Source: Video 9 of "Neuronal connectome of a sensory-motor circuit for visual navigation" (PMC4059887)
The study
The authors map the neurons linking the eyes to muscles and cilia in larvae of the marine annelid Platynereis dumerilii by serial-section electron microscopy, and destroy chosen eyes with a laser to test what they do in light-guided swimming.

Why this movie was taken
It documents the ablation procedure used before the behavioural tests. One live larva (probably about 3 days old; the caption gives no age or genotype) is held between slide and coverslip in seawater with MgCl2 to keep it still. Grey is transmitted DIC; red is 635-nm light reflected by eye pigment, overlaid on DIC. It is not a fluorescent label. The larva has four eyes, two per side, and two separate, more ventral eyespots. The imaging focus is changed to show their positions, so some changes in view come from refocusing. A pulsed 351-nm laser is aimed at the right eyes; the caption does not say which side of the image that is. Single panel, 1.1 s between frames, 104 frames, no printed clock. Scale bar 25 µm.

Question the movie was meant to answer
Where do the pigmented eyes and eyespots lie, and what, if anything, changes in the targeted eyes, the untargeted eyes and nearby tissue?

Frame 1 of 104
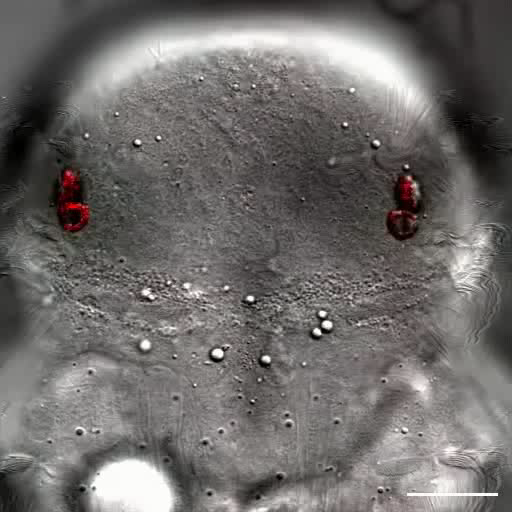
The larva's head carries its steering system for light-guided swimming. Each eye pairs photoreceptors with a pigment cup that blocks light from some directions, making its response directional. In the circuit mapped by this study, photoreceptors signal through brain interneurons to motor neurons that contract trunk muscles on one side, so the larva turns by comparing light between its left and right eyes while cilia propel it. Destroying chosen eyes tests that comparison.

Both eye pairs are still intact here. On each side of the head, two pigmented cups about 8–10 µm across sit almost touching. The more posterior one forms a ring of reflective pigment around a less reflective centre, as expected when the focal plane cuts across a cup; its neighbour looks elongated, probably because it is cut at another angle. The slightly different left and right outlines probably reflect tilt or focus rather than injury. The separate ventral eyespots are not distinguishable at this focus.

The surrounding tissue is smooth and continuous, with scattered round droplets, probably lipid reserves. Wavy, comb-like streaks along the flanks suggest that cilia are still beating although MgCl2 is holding the body still. No laser damage is visible, so this frame serves as the baseline.

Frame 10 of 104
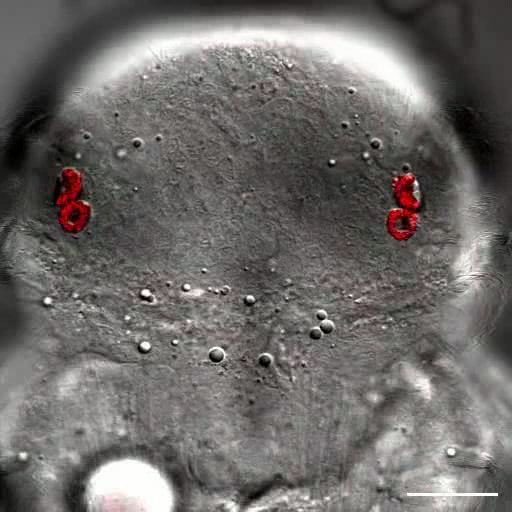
The eyes stay intact, and the new focal plane shows more of how their pigment shields are built. Both posterior eyes now appear as closed pigment rings around a weakly reflective core. In *Platynereis*, the light-sensing extensions of the photoreceptors lie inside the cup, so this core probably contains them, screened by the surrounding pigment cells. The anterior eyes look like thick curved walls with less pigment on their outer flank, probably because the cups open sideways. That would give the left and right eyes different views, which the larva needs for comparing light across its body.

Pigment reflection strengthens on both sides together while many fixed droplets switch from bright to dark, so refocusing, not a pigment response or laser injury, explains the change. The once-dim posterior eye now matches its partner, supporting the earlier reading of tilt or focus. Neighbouring tissue remains continuous, and the separate eyespots are still not evident.

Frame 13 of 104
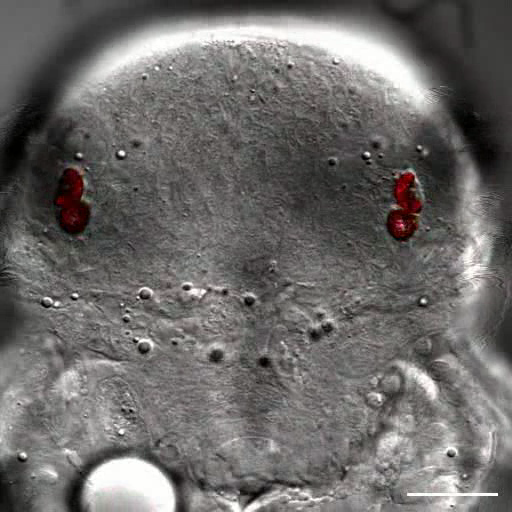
The posterior eyes now show that their pigment shields are cups rather than open tubes. As the focus moves through the head, the weakly reflective core of each ring shrinks and is replaced by pigment, leaving a nearly filled disc. The optical section has probably passed from the photoreceptor-containing cavity into the closed wall of the cup, where pigment cells block light arriving from that direction. One side fills in slightly before the other, which supports the small head tilt proposed earlier. The anterior eye on the later-filling side keeps its curved wall and paler outer flank, still consistent with a cup opening sideways.

Pigment reflection dims on both sides while droplets blur or come into focus across the head and deeper trunk structures sharpen, so a change of depth explains this better than pigment loss. The small bright spot in one posterior eye is probably reflection from its wall, not injury: its outline and neighbouring tissue stay intact. The ventral eyespots are still not evident.

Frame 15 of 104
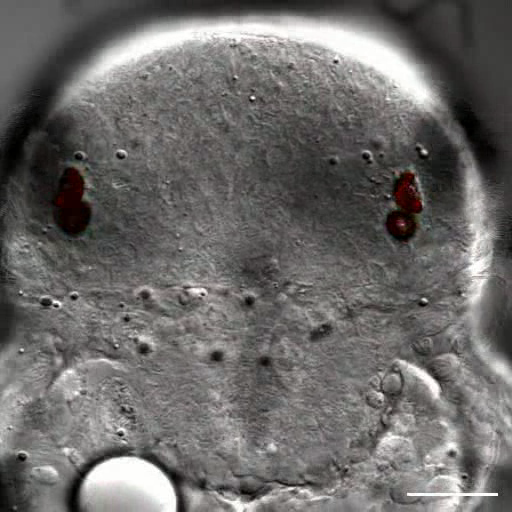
The pigment shields keep closing over as the focus moves farther through the eyes, and now the anterior eye that had shown a curved wall joins in. Pigment fills more of its paler outer flank, so that flank is probably the mouth of a cup with a wall at this depth, rather than a side lacking pigment cells. On the opposite side, the posterior eye has lost its last trace of a central core and is a uniform disc, as expected for a section through solid cup wall.

Reflection from all four eyes weakens over about 2 s while nearby droplets blur, which fits defocus rather than bleaching or pigment breakdown. The bright spot in the other posterior eye settles into a single central glint, probably reflection from the curved cup wall; no bubble, rupture or scattered pigment accompanies it. Fine streaks along the flank suggest cilia are still beating. The ventral eyespots remain unidentified, and no laser damage is visible.

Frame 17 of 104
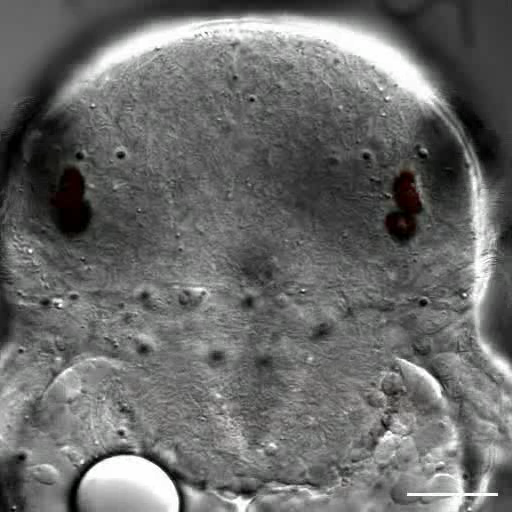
The eyes' pigment shields are still in place and still blocking light, even though their reflection keeps fading over these 2 s. All four cups stay dark in transmitted light and keep their outlines, so the pigment cells have not lost or scattered their granules. The focal plane is simply leaving the reflective layer, as the droplets around the eyes turning from bright to dark-centred also suggest.

The fading is uneven. The posterior eye that closed first is now almost black while the anterior eye beside it still reflects faintly, and on the other side the anterior eye also outshines its partner, apart from the posterior eye's dwindling central glint. The anterior cups therefore probably extend farther in the direction of focusing, so the two eyes of each pair sit at slightly different depths.

The body wall beside one eye pair sharpens into a thin, unbroken layer, with streaks outside it that probably come from beating cilia. No laser injury is visible, and the ventral eyespots remain unidentified.

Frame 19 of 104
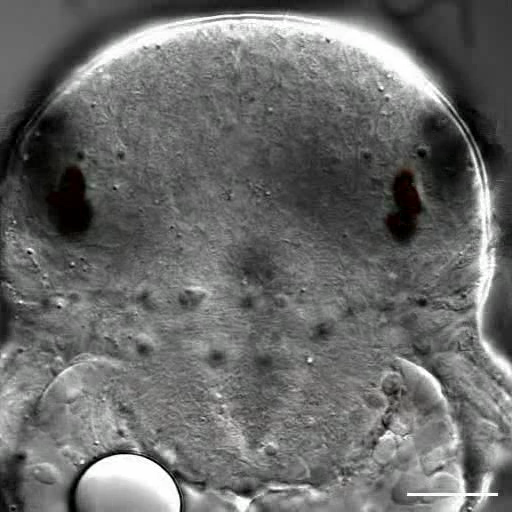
The eyes remain intact light shields as the focus leaves them behind. Their pigment still absorbs transmitted light, so all four stay dark, but the reflection is now very faint and the central glint in one posterior eye has gone. Each pair is merging into a single blurred silhouette while the nearby droplets also lose contrast, as expected of defocus rather than fused or burst cups. The loss of the glint without any bubble or debris supports reflection from the cup wall over injury.

The head's surface layer now appears as a thin double contour, probably cuticle over epidermis, and extends unbroken farther around the front and both sides. The outline also widens slightly beside one eye pair, so the focus is probably moving toward the head's widest level, below the eyes and toward the ventral eyespots. Diffuse shadows lateral to both eye pairs could come from out-of-focus eyespots, but no pigment reflection there confirms this yet.

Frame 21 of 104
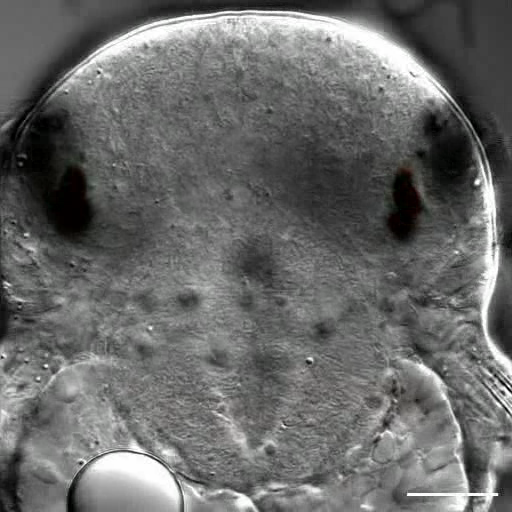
The head is now sectioned below the level of the four eyes, and the lateral shadows behave more like structures coming into focus. In about 2 s, the dark areas in front of and lateral to each eye pair deepen, and small compact clumps emerge within them near the body wall. This modestly strengthens the case for the ventral eyespots, but the clumps still give no pigment reflection and the broad shadows remain blurred, so they could be other absorbing tissue.

The eyes themselves do not change biologically: they stay dark and keep their outlines. One pair has almost stopped reflecting while the other stays faintly reflective along its length, again consistent with a tilted head.

Along one flank, just behind the head, stiff parallel rods sharpen. They are probably chaetae, the bristles of the developing trunk appendages, because they are straighter and thicker than the ciliary streaks. The body wall remains continuous, with no sign of laser injury.

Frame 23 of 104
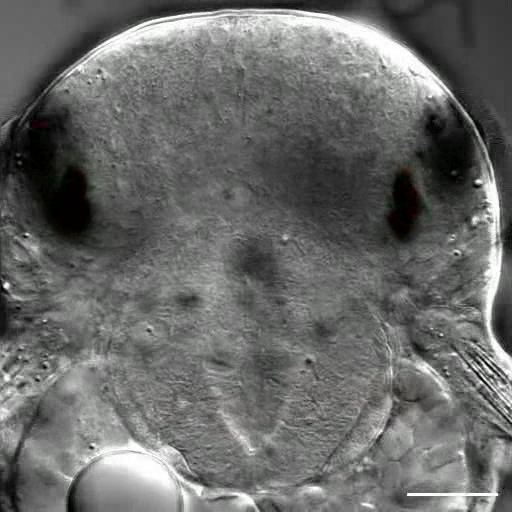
One ventral eyespot is probably coming into view, separate from the main eyes. A small patch of pigment reflection, about 5 µm wide, appears close to the body wall, in front of and lateral to one eye pair, within the shadow already suspected of hiding an eyespot. It is faint and only just visible in this frame, so the identification remains provisional. It lies on the side whose eyes lost reflection first, as a tilted head would predict. The opposite shadow deepens but does not yet reflect.

The same deeper section exposes the machinery of feeding and movement. Fine curved fibres sharpen along the rounded midline mass, probably muscle or sheath of the developing foregut, beside large yolk-rich cells. The chaetae can now be followed farther into the flank as a converging bundle, supporting their identification.

All four eyes keep their dark silhouettes, and no laser damage is visible.

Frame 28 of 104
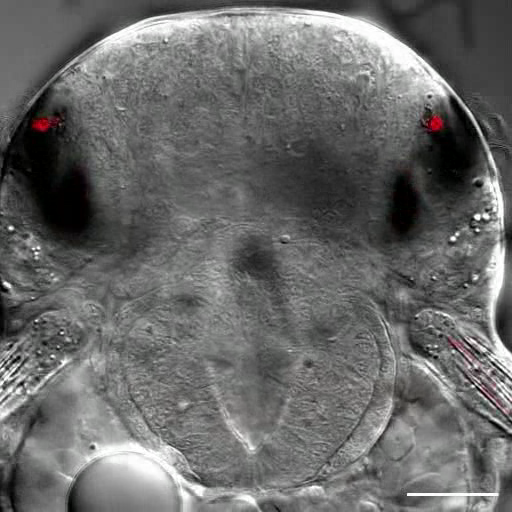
The larva's second, simpler set of light detectors is now in view: both ventral eyespots reflect, so the provisional identification holds. The second eyespot appears about 1 s after the first, and both brighten over roughly 5 s into compact patches 4–6 µm across, about 22 µm in front of each eye pair and slightly lateral to it. In young *Platynereis* larvae each eyespot is one photoreceptor beside one shading pigment cell and steers the larva by synapsing directly on ciliary-band cells. By three days a second photoreceptor has joined it and projects to the brain, while the direct ciliary connection remains (PMC3687135, PMC4477197). Phototaxis at this age is attributed mainly to the four larger eyes (PMC6019069), so the eyespots probably add to steering rather than lead it.

Each eyespot fills only a front corner of its dark shadow, so most of that shadow is not eyespot pigment.

Chaetae now show on both flanks, and one bundle also reflects. Chitin bristles can do this without pigment, so the eyespot identification rests on paired position and dark granules too. The foregut outline sharpens, consistent with deeper focus. The eyes stay dark, without visible laser damage.

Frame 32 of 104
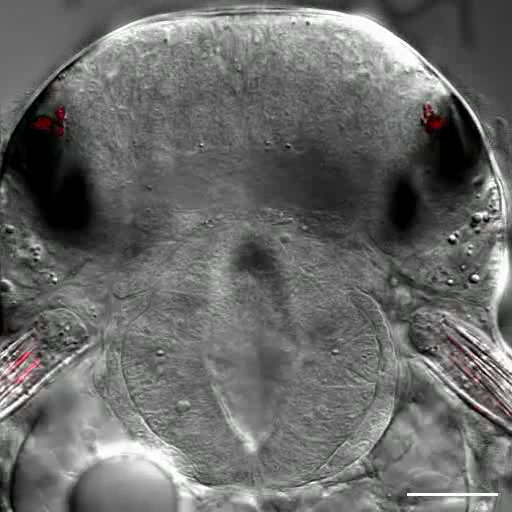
Each ventral eyespot turns out to have a more extended pigment shield than the compact patch seen earlier. As the focus deepens, granules light up along the medial edge of both eyespots, forming a narrow arm 6–8 µm long beside the original patch, whose reflection falls by more than half. The arms are near mirror images and emerge gradually over about 4 s, so they are probably another part of a curved shield, not pigment moving or spilling from a damaged cell. Serial electron microscopy at three days found a single pigment cell per eyespot, with a cup-shaped hollow holding the microvilli of two photoreceptors (PMC3687135). One bent cell therefore explains patch and arm most simply, with the hollow perhaps lying between them. The photoreceptors themselves are not resolved.

Chaetae on the opposite flank now reflect too, supporting reflection from chitin. The foregut wall sharpens on both sides, with fine lines running across it that are probably elongated epithelial cells or radial muscle. The main eyes lose their last trace of reflection but stay dark and intact, with no visible laser damage.

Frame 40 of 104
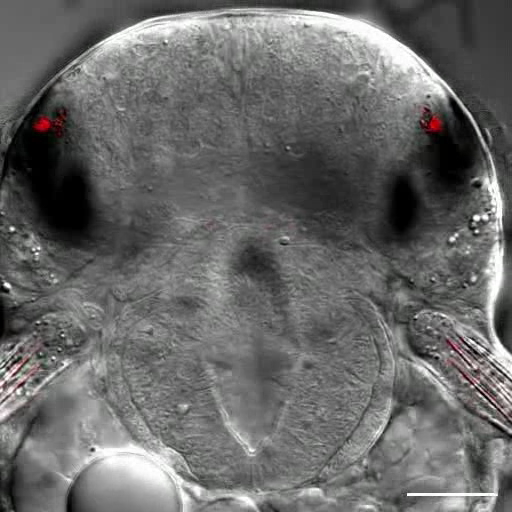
The ventral eyespots' pigment shields stay intact while the focus passes its deepest level and turns back. Over the first 2–3 s the lateral patches keep dimming and the medial arms dominate. Over the next 6 s the patches return to compact discs 4–5 µm wide, while the arms break up into separate granules. Both eyespots do this together and in place, and the head passes back through the same views in reverse order, ending close to its appearance just after the eyespots first lit up. A change of focus therefore explains the sequence better than pigment dispersal or a second cup wall. The patch and the arm probably lie at slightly different depths of one bent shield, the arm being the more ventral part. The large yolk or lipid droplet beside the foregut regains a sharp edge as the plane climbs.

Weak reflection also appears near the midline between brain and foregut only around the deepest level, strongest after about 3 s, then nearly fades. It lacks the eyespots' dark pigment, so it probably comes from a thin layer of refractile granules or fibres rather than another eye. The main eyes stay dark and intact, with no visible laser damage.

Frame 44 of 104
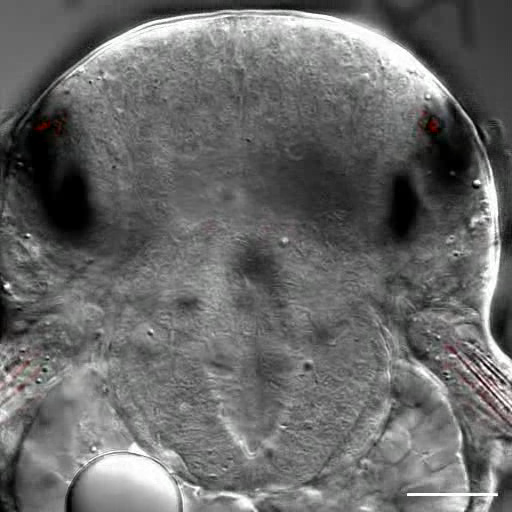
The ventral eyespots keep their pigment shields while the focus climbs on toward the main eyes. Over about 4 s both lateral patches lose reflection, one shrinking to a thin streak and the other to a dim granular spot, but the dark granules stay in place. Meanwhile the foregut wall blurs and the silhouettes of the main eyes gain firmer edges, especially on the side that stopped reflecting last. Structures fade in the reverse of the order in which they appeared, as they should if only the plane is moving.

Near the body wall, the rounded sac from which the chaetae emerge loses definition, and fine wavy fibres become clearer just in front of it. The sac probably houses the cells that build each bristle, and the fibres are probably muscle, though no contraction is visible. Yolk-cell borders beside the foregut also sharpen. No laser damage is visible.

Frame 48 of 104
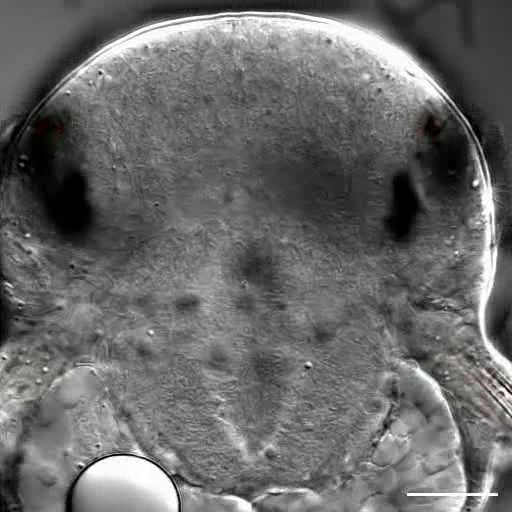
The larva's light detectors stay intact as the focus climbs toward the main eyes. Over about 2 s both eyespots lose nearly all their remaining reflection, leaving faint traces over dark granules that have not moved. The chaetae lose most of theirs over the same time. Chitin bristles and pigment cells have no biological reason to fade together, so moving focus explains this better than bleaching or injury, although image compression sharpens the last step of the fade.

Beside the body wall, the silhouette of one eye pair gains a notch, so its anterior and posterior cups are separating again as neighbours rather than one fused mass. They do not reflect yet, so the plane is still below their reflective layer.

The wavy fibres in front of the chaetal sac sharpen without shortening or shifting. If they are muscle, their slack course fits relaxation by MgCl2, which is known to suppress calcium-dependent transmitter release. Borders within the yolk-rich tissue also become crisper. No laser damage is visible.

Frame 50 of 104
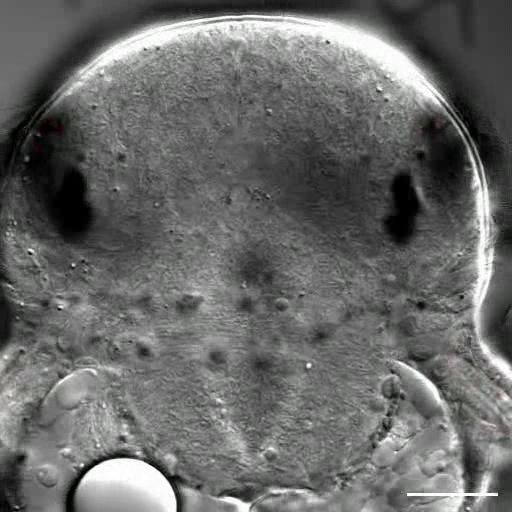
The larva's eye pairs begin to resolve into separate pigment shields again as the focus keeps climbing. The notch between anterior and posterior cups deepens in the pair that showed it first, and the opposite pair now gains a slight waist. Neither reflects yet, so the plane is probably still below their reflective layer. The eyespots are down to a trace of reflection, with their dark granules still in place.

Leaving the chaetae behind exposes other layers of the body wall. Within about 1 s the bristle bundle blurs away, and fine oblique fibres sharpen between one eye pair and the flank, in a different direction from the wavy ones. They are probably another muscle layer, though nerve fibres are possible; neither set visibly contracts. A small cluster of refractile granules also sharpens near the midline of the brain, in front of the foregut. They resemble the scattered droplets elsewhere in the head and are probably stored lipid, since they give no pigment reflection.

No bubble, rupture or scattered pigment indicates laser damage.

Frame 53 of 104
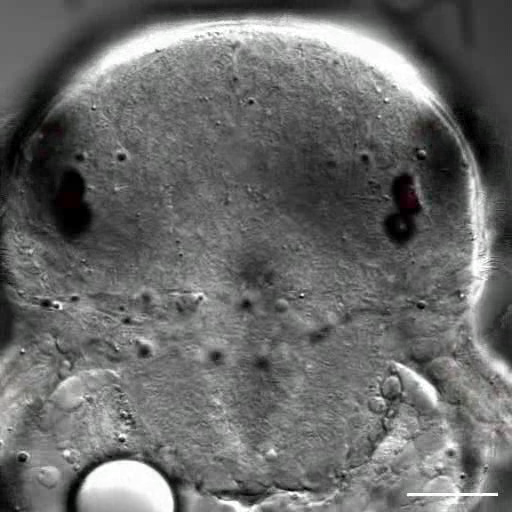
The main eyes' pigment shields return to focus in the reverse of the order in which they faded, as intact structures should. Over about 3 s, reflection reappears first in the anterior eye on both sides, stronger in the pair that separated first, while the posterior eyes stay black. This supports the earlier inference that the anterior cups reach deeper, toward the eyespots. The stronger pair now resolves into two touching cups.

A pale spot grows in the centre of that pair's posterior eye without pigment reflection. It is probably transmitted light, either through a thin part of the cup or diffracted around it; if this is the earlier glint, reflection from the cup wall is a less likely explanation. No bubble or debris suggests a laser hole.

Comb-like streaks reappear along the flank just behind the eyes, probably beating cilia of the prototroch, the larva's main swimming band. MgCl2 can quiet muscle without stopping cilia. The oblique fibres blur, and the eyespots' granules soften with depth.

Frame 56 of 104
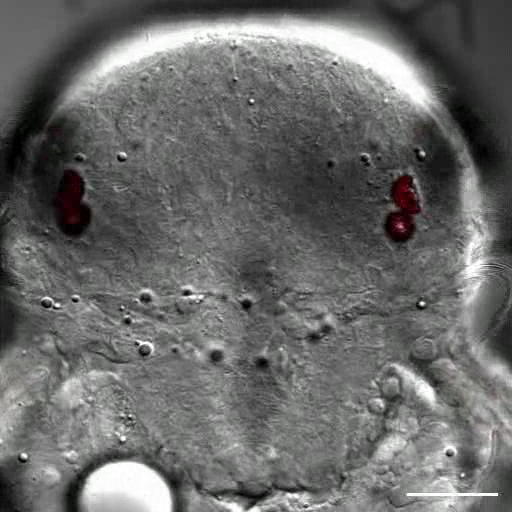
The four main eyes still have their pigment shields, now back in focus before any visible laser damage. Over about 3 s reflection strengthens first in the anterior eyes, then in the posterior ones, on both sides. Recovery of all four suggests that the earlier darkening was loss of focus, not bleaching or pigment loss.

The sharper pair shows two cup orientations. Its posterior eye is a filled round disc, as expected for a section through closed wall, while its anterior eye has a straight, slightly notched lateral edge, supporting a cup that opens sideways. The central pale spot stays put as reflection grows around it, so transmitted and reflected light may both contribute; no bubble or debris marks it as an injury.

Behind that pair, the comb-like streaks become long curved filaments reaching well beyond the body wall. This strengthens their identification as prototroch cilia, probably still beating because their arcs change between frames while the head stays still.

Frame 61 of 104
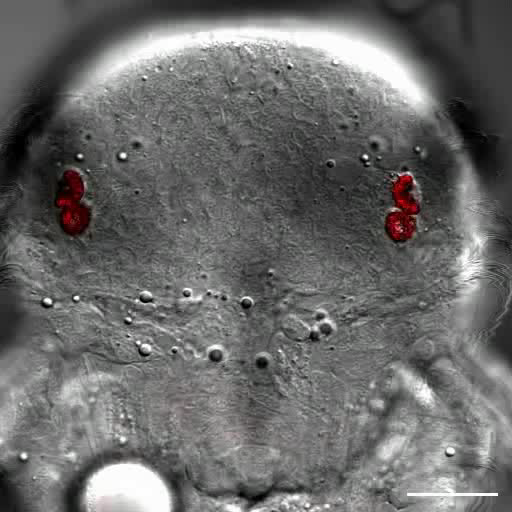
The main eyes' cup architecture reappears as the focus climbs, still with no sign of ablation. Over about 5 s, the anterior eye of the sharper pair changes from a notched patch into a C-shaped wall around a less reflective, granular hollow facing the flank. This repeats the earlier view in reverse and strengthens the case for a sideways opening. The pale, textured material at its mouth probably includes photoreceptor endings or the clear material filling the cup, though neither is resolved.

In the posterior eye behind it, the single pale spot breaks into several specks within an intact rim. It probably marks the thin, granular floor of the cup, just below the cavity, where some light leaks through; a laser hole would more likely leave a bubble or displaced pigment. The opposite posterior eye also begins to show a small central core.

Ciliary streaks now extend along both flanks and keep changing, so the cilia are probably still beating.

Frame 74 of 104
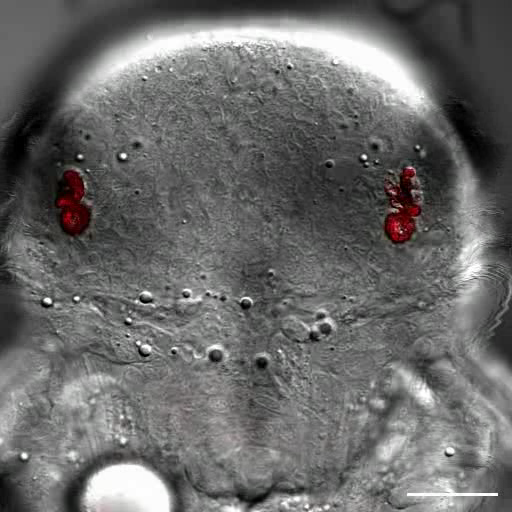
Laser ablation has begun: the anterior eye of the sharper pair is losing its pigment cup, which identifies this pair as the targeted right eyes. The cup holds its shape for about 3 s, then its front medial wall bursts within about 1 s and pigment fills the hollow that had faced the flank. About 2 s later bright refractile specks cluster at the break, and nearly all are gone 1 s after that. They are probably short-lived bubbles: pigment absorbs the ultraviolet pulses, and rapid heating or plasma formation can tear the cell. After a pause of about 3 s further steps break the middle of the wall. By now dark and weakly reflective fragments reach about 2 µm toward the brain and the front tip has moved about 1.5 µm forward, while a lateral strip and a smooth rear lobe remain.

The tissue gives way slightly: the still-round posterior eye widens and shifts back by up to about 1 µm, and droplets beside the wound move outward by about 0.4 µm. Distant head droplets and the opposite eyes stay put, so this is local injury rather than refocusing. Changing ciliary arcs suggest beating continues. Pigment breakage should impair directional shading, but photoreceptor death is not visible.

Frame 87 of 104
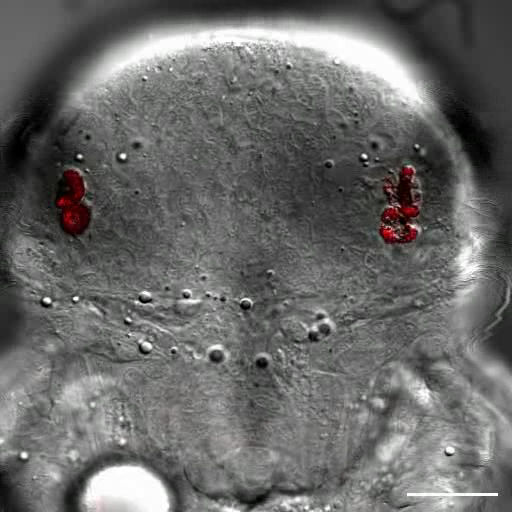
The laser has now broken the second eye of the targeted pair, so both right eyes have lost an intact pigment cup. The posterior eye stays a round disc for nearly 7 s, then opens within about 1 s: a bright, dark-rimmed speck marks its centre, and its front and back separate. A second burst of specks follows 2 s later and is mostly gone after another second, as in the anterior eye, supporting short-lived bubbles from heated pigment or plasma. A pale refractile body at the lateral edge, however, lasts at least 5 s, so it is more likely swollen cell material. A pale, granular gap now separates a front clump from a curved rear rim, and the remains have widened from about 9 to about 11 µm, spreading toward both brain and flank. Beside the front clump, the smooth rear lobe of the anterior cup survives.

The pigment stays in clumps rather than dispersing, probably held by remaining cytoplasm and neighbouring cells. The anterior fragments barely change, so that cup does not keep disintegrating between hits. The opposite eyes keep their outlines, nearby droplets stay almost in place, and ciliary arcs still change. The larva should therefore lose directional shading on one side only, though photoreceptor death remains an inference.

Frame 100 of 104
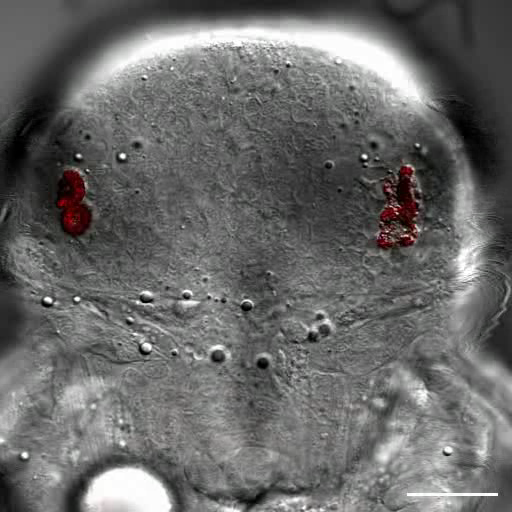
The laser probably keeps hitting the targeted eyes, breaking the pigment pieces that survived the first hits. The smooth rear lobe of the anterior cup goes first, turning speckled in one step after about 2 s, so no intact wall of that cup is left except its front tip. The posterior eye's rear rim holds for several more seconds and then fails in two halves. Its medial half shatters within about 1 s amid bright specks that vanish a second later, and its lateral half breaks about 5 s after that, taking with it the pale refractile body at its edge. The rear edge shifts roughly 1 µm backward. Separate quick steps with pauses between them fit repeated pulses better than slow cell collapse.

Duller refractile specks remain among the fragments, so these are probably debris or pigment granules, while the brightest ones again behave like short-lived bubbles. Curved outlines just behind the eye, and beside the anterior remnant toward the brain, become steadily clearer, whereas tissue at the same place on the opposite side does not. They are therefore probably swollen or displaced cell borders around the wound, with at most a small contribution from focus.

The opposite eyes keep their cups and their reflection, and changing ciliary arcs suggest that beating continues. Damage therefore stays local, leaving shading intact on only one side; photoreceptor death is still unresolved.

